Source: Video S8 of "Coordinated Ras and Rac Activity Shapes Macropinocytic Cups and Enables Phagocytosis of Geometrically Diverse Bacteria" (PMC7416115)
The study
The authors study RGBARG, a Dictyostelium discoideum protein with RCC1, RhoGEF, BAR and RasGAP domains. They compare cells with and without it during the uptake of fluid, beads, yeast and bacteria.

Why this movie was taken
It is part of live observations of how individual cells deal with a large particle. This cell is from Ax2 (label at top left), the axenic laboratory parent strain, with RGBARG intact; Ax2 carries a mutation in the RasGAP NF1. Cells express PHCRAC-GFP (shown in grey), a reporter of the membrane lipid PIP3. The particles are TRITC-labelled budding yeast (red). The movie is a single confocal plane taken by spinning disc microscopy, in one panel. The printed clock runs from 0 to 330 s over 34 frames, so about 10 s apart. A scale bar is drawn, but its length is not stated for this movie.

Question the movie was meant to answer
How does an Ax2 cell interact with the yeast it touches, and where and when does the PIP3 reporter collect during the encounter?

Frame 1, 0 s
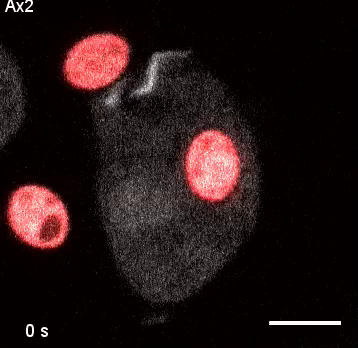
This Dictyostelium amoeba feeds by pushing cup-shaped folds of plasma membrane around fluid (macropinocytosis) or particles (phagocytosis). From other work, active Ras and PI3-kinase form a PIP3-rich patch inside the cup, while Rac-driven actin assembly concentrated at the patch's edge extends the rim. Ax2 lacks the RasGAP NF1, so its Ras and PIP3 patches, and hence its cups, tend to be large. RGBARG, intact here, has a RhoGEF and a RasGAP domain, so it could couple rim protrusion to confinement of Ras activity. The test is whether the cell can shape a cup around something as large and stiff as a yeast, and where PIP3 builds up as it tries.

The cell is already active at one end: PHCRAC-GFP lines a bent stretch of membrane there, with a smaller enriched spot across a narrow gap, beneath the nearest yeast. These are probably two walls of an open cup cut in section, though a single plane cannot show whether they join. The yeast sits at one lip and is not enclosed, so this PIP3 could belong to a macropinocytic cup that began independently of it. A second yeast lies within the cell outline without a reporter coat, consistent with an older phagosome that has lost its PIP3.

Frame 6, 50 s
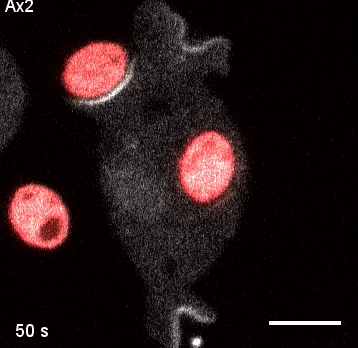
The cell has now started a phagocytic cup on the yeast. PHCRAC-GFP is at most faint at the contact until 20 s, forms a clear arc by 30 s, then brightens and lengthens to follow roughly a third of the yeast's outline by 50 s. Adhesion probably triggers local Ras and PI3-kinase activity, and the PIP3 domain widens as rims advance over the curved wall.

The adjacent PIP3-lined membrane is a separate macropinocytic cup: it folds, its base forms a small loop at 30 s, and a coated vesicle lies free at 40 s. By 50 s that vesicle has lost its signal or left the plane, while the remaining ruffle persists, dimmer. The earlier spot under the yeast fades separately, so it was probably not this cup's second wall.

Another PIP3-lined fold extends at the opposite end, so fluid and particle uptake run in parallel, perhaps sharing limited Ras, Rac and actin regulators.

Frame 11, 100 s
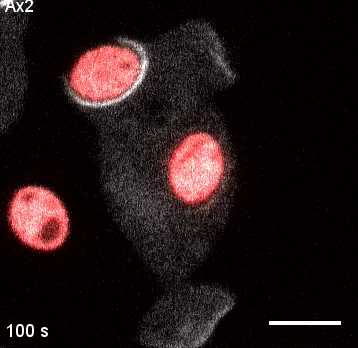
The phagocytic cup has grown past the middle of the yeast. Both lips advance at a fairly steady pace, taking the PHCRAC-GFP lining from a little over a third of the outline at 50 s to nearly half at 70 s and roughly 60% by 100 s. One lip has rounded one pole of the oval yeast and the other has reached the opposite pole, where the membrane must bend most sharply. The yeast also shifts slightly toward the cell while the free yeast stays put, so it is probably being drawn in. PIP3 spans the whole cup rather than moving forward as a narrow band, consistent with a sustained Ras domain inside an advancing actin rim; in other work on yeast uptake the actin nucleator SCAR rings the edge of such a patch [PMC5154761]. RGBARG's BAR domain may help fit this machinery to the curved surface, but one cell cannot show that.

Fluid-uptake folds turn over faster. The neighbouring fold loses its PIP3 lining by 70 s; a faint spot moving inward at 60–70 s could be a small macropinosome. A new patch then forms on that lobe's edge. The opposite fold also flattens into a broad lobe, joined by a narrow neck.

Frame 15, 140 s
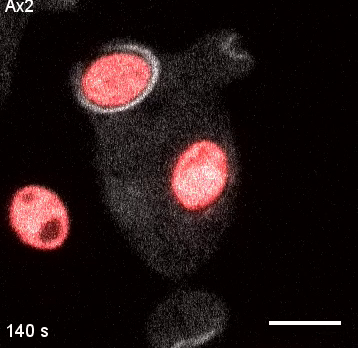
The phagocytic cup is now narrowing toward closure, but its PIP3 lining has stopped keeping pace with its lips. The coat is brightest at 110–120 s and by 140 s has lost about a quarter of its intensity above cytoplasm. The strongly lined part levels off at about two thirds of the outline, while cytoplasm creeps beyond both poles and leaves only a narrow gap on the side facing away from the cell body. The newest lip segments carry much weaker PHCRAC-GFP than the base, so the actin rim probably keeps advancing while Ras and PI3-kinase signalling behind it is already weakening. The yeast moves further toward the cell while the free yeast stays put, consistent with continued pulling. Its section keeps the same size, so loss of focus is unlikely to explain the dimming.

On the neighbouring lobe, the nearly straight PIP3 patch buckles into a notch at 130–140 s, probably a new macropinocytic cup. The opposite lobe keeps PIP3 at its far edge, but the neck I described is barely visible, so it could be a separate cell.

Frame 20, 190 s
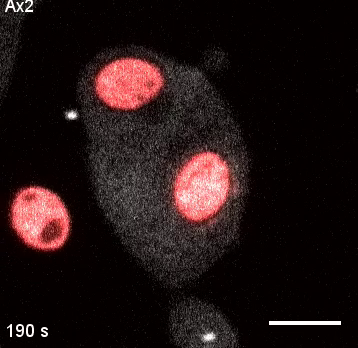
The cell has drawn its cup closed around the yeast in this plane, and PIP3 signalling shuts down before the lips meet. PHCRAC-GFP on the cup is down to roughly half its peak by 150–160 s and about a quarter by 170 s, while a narrow gap still separates the lips on the outward side. Cytoplasm bridges that gap by 180 s, when only a faint arc remains on the side facing the cell body, and by 190 s the coat is undetectable. Loss of PIP3 is therefore not simply a result of the cup pinching off. Falling Ras or PI3-kinase activity, with phosphatases removing the remaining lipid, could drain an open cup.

Cytoplasm now surrounds the yeast, which sits deeper and has tilted enough for its internal dark spots to reappear. This looks like engulfment, but one plane cannot show whether the membranes fused or a mouth stays open above or below.

The neighbouring lobe's notch folds, dims and leaves no clear vesicle as the lobe shrinks. In the opposite lobe, PIP3 condenses into a compact spot, perhaps a collapsing cup or small macropinosome.

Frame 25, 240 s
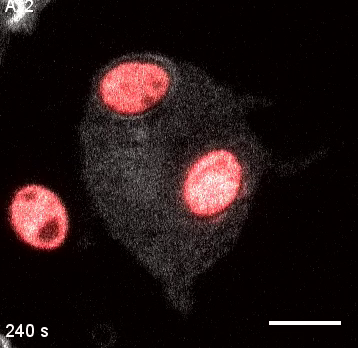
The cell still encloses the yeast in this plane, but only under a thinning outer layer of cytoplasm, and the reporter is faintly returning around it. The outward layer thins markedly between 190 and 220 s, so the yeast is no longer being drawn deeper. The surrounding membrane stays bare of PHCRAC-GFP until about 220 s. By 230–240 s a weak rim appears, clearest on the outward side and also on the side facing the cell body, at no more than about a sixth of the first coat's peak. This could be a second, weaker burst of PIP3 synthesis, which a cup still joined to the plasma membrane might more readily support. PHCRAC also binds PI(3,4)P2 [PMC3022777], and the outward part could be nearby cell cortex. The older phagosome shows no comparable coat.

A compact PHCRAC-GFP spot appears between the two yeasts at 210 s, then fades to barely visible by 240 s. It is probably a small macropinosome that entered the plane and then lost its PIP3, though it could simply have drifted out again.

The opposite lobe shrinks to a thin tail continuous with the cell, favouring a retracting extension of this cell. The untouched free yeast recruits no reporter.

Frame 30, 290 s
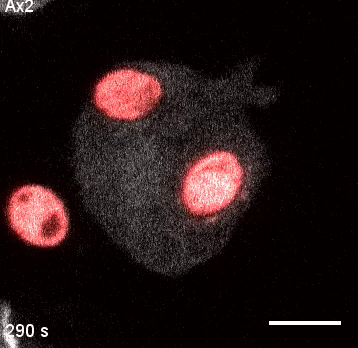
The cell is beginning to uncover the yeast as the second, weaker reporter coat fades. From about 260 s cytoplasm is no longer detectable over the yeast's outward pole, and the bare stretch widens to about a fifth of the outline by 290 s. The yeast also shifts slightly outward between 280 and 290 s. The cup is therefore probably reopening or retracting, although a layer too thin to resolve could remain. In other work, cups that give up a yeast disassemble their actin and recruit myosin II as they retract [PMC3022777]; neither is reported here. The faint PHCRAC-GFP rim persists until about 260 s, is much weaker at 270 s and close to cytoplasmic level by 280–290 s, so this pulse was brief as well as weak.

The cell is also changing shape without making cups. Its tail shortens and is absorbed into a rounded edge by 290 s, probably by cortical contraction, while a new protrusion on the flank between the two yeasts grows and splits into two lobes. Neither lobe is enriched in PHCRAC-GFP, unlike the earlier fluid-uptake folds, so these are probably pseudopods, which in other work can extend without PIP3. The older phagosome carries at most a faint short arc, and the free yeast none.

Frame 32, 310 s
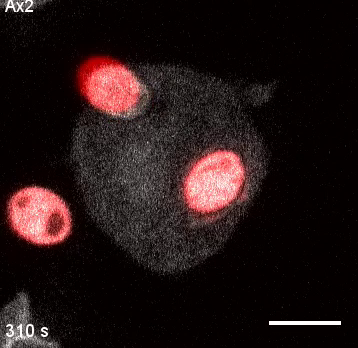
The cell is now pushing the yeast out through the side where it had already become uncovered. At 300 s about a quarter of the outline is bare while the yeast has barely moved; within the next 10 s it shifts sharply outward and projects past the cell edge, with about half its outline exposed. The older phagosome and the free yeast barely move, so this is local expulsion. Cortical contraction or recoil of the stretched cup could be pushing it out.

The pale crescent on its inner side should not be read as new PIP3. The yeast's whole image in the GFP channel, normal in size, lies behind its TRITC image, as expected if it moved between exposures, and the crescent is its trailing edge.

The gradual uncovering before the push favours a cup that never sealed, or was sealed so weakly that it reopened toward the medium. Fusion of a sealed phagosome back with the plasma membrane is the alternative, and this plane cannot exclude it.

One of the two uncoated pseudopods has merged back into the flank; the other persists as a small knob.

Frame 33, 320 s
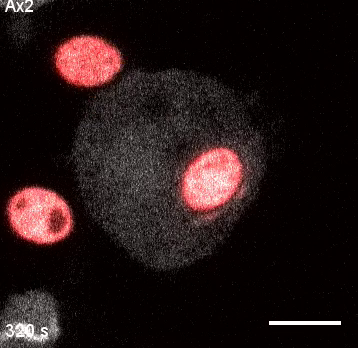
The cell has now fully expelled the yeast, so this phagocytic attempt has failed. Between 310 and 320 s the yeast moves from half-lodged in the cell edge to lying just outside it, turned, with a thin gap between them in this plane. Its two channel images line up again, so it has probably slowed after a fast push. Wrapping took more than 100 s; release began with about 40 s of gradual uncovering and ended in a push of about 20 s, as expected if tension in the cortex or stretched cup drove it out once the mouth was wide enough. Myosin II collects at the border of cups that release yeast in other work [PMC3022777], but this movie carries no myosin reporter.

Cytoplasm already fills most of the vacated space, leaving only a shallow, flattened edge with no cup walls or PHCRAC-GFP enrichment. Extensive PIP3 coating therefore did not secure this particle.

The older yeast stays inside, so the cell has not lost its grip generally. The remaining pseudopod has also almost disappeared, leaving the cell rounder.

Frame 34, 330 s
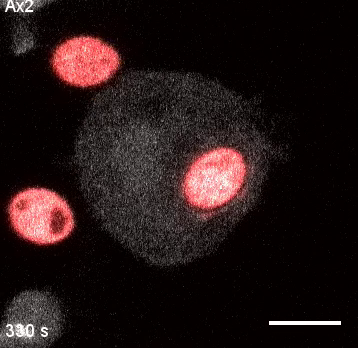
The cell has not tried to recapture the yeast by the end of the movie. The expelled yeast stays outside and barely moves, confirming that the fast push ended by 320 s. PHCRAC-GFP remains diffuse, with no patch or cup facing either outside yeast. Closeness alone therefore does not restart PIP3 signalling here, perhaps because adhesion is too weak or the cortex needs time to recover, though a later attempt cannot be excluded.

The cortex smooths further. Faint projections beyond the flank holding the older yeast reach a little further, probably thin or out-of-focus protrusions without PIP3 enrichment.

Overall, PIP3 appeared by 30 s, peaked on the cup at 110–120 s, then faded to a quarter of its peak by 170 s while the lips were still apart in this plane. A weak return at about 230–260 s did not last, the yeast was progressively uncovered from 260 s, and it was expelled by 320 s. This Ax2 cell could thus build an extensive PIP3-lined cup without keeping its target. The order fits PIP3 failing before the cup was secured, but one cell cannot show whether that loss, adhesion or cup shape was limiting.

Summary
A Dictyostelium cell takes up particles by extending an actin-driven membrane cup around them. From other work, Ras and PI3-kinase mark the cup interior with PIP3 while actin nucleators ring its edge [PMC5154761], and RGBARG may link rim protrusion to limits on Ras activity. This Ax2 cell began with a PIP3-lined fold beside a yeast and an uncoated yeast already inside. PHCRAC-GFP formed a clear arc at the contact by 30 s and spread steadily to about a third of the yeast by 50 s and roughly 60% by 100 s. The coat peaked at 110–120 s. It then dimmed, to a quarter of its peak by 170 s, while the lips crept on and left a narrow gap. The lips met in this plane by 180 s and the coat was gone by 190 s, so engulfment looked complete. Macropinocytic folds formed and faded nearby over the same period. A weak rim returned at about 230–260 s. From 260 s the yeast's outward pole became uncovered, reaching a quarter of the outline by 300 s, and the yeast was then pushed out by 320 s. The cell made no new attempt by 330 s, while keeping the older yeast.

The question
The movie answers where and when PIP3 collects clearly for this cell, but why uptake failed only partly. PHCRAC-GFP collects on membrane touching the yeast from about 30 s, spreads along the cup as its lips advance (100 s frame), is already weakening at 140 s and is gone by 190 s. The fading starts before the lips meet in this plane, so the PIP3 patch dissipated from a cup that still looked open. A weak rim returns around 230–260 s (240 s frame). The yeast is partly uncovered at 290 s, half out at 310 s and outside at 320–330 s. The study reports that yeast escape after PIP3 dissipates in 22% ± 7% of Ax2 attempts and that uptake fails in 4% ± 5% without RGBARG. In the companion movie of a cell lacking RGBARG, PIP3 encircles the whole yeast as the lips meet and stays bright for about 40 s more. The single plane here cannot show whether the cup sealed, and one cell per strain cannot show what RGBARG contributes.

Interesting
1. The main PIP3 coat faded while a gap remained between the lips, and the yeast was lost more than two minutes later. Early signal loss may leave a cup that wraps but does not seal. I am fairly sure of the order in this plane and unsure of the cause. Fast 3D imaging with a fluid dye and an active-Ras reporter would show whether the cup stayed open and whether Ras fell first.

2. The yeast was uncovered over about 40 s before a push of about 20 s. Either an unsealed cup retracted, or a sealed phagosome fused back with the surface. Release is certain; the route is not, though gradual uncovering favours retraction. Myosin II collects on cups that release yeast in other work [PMC3022777], so a myosin II reporter or inhibition would test contraction here.

3. The weak rim at 230–260 s could be renewed PI3-kinase activity, perhaps a failed second attempt at an unsealed cup, or PI(3,4)P2 or nearby cortex. I am moderately sure the rim is real and unsure of its identity. Lipid-specific reporters with a membrane marker, plus acute PI3-kinase inhibition, would separate these.

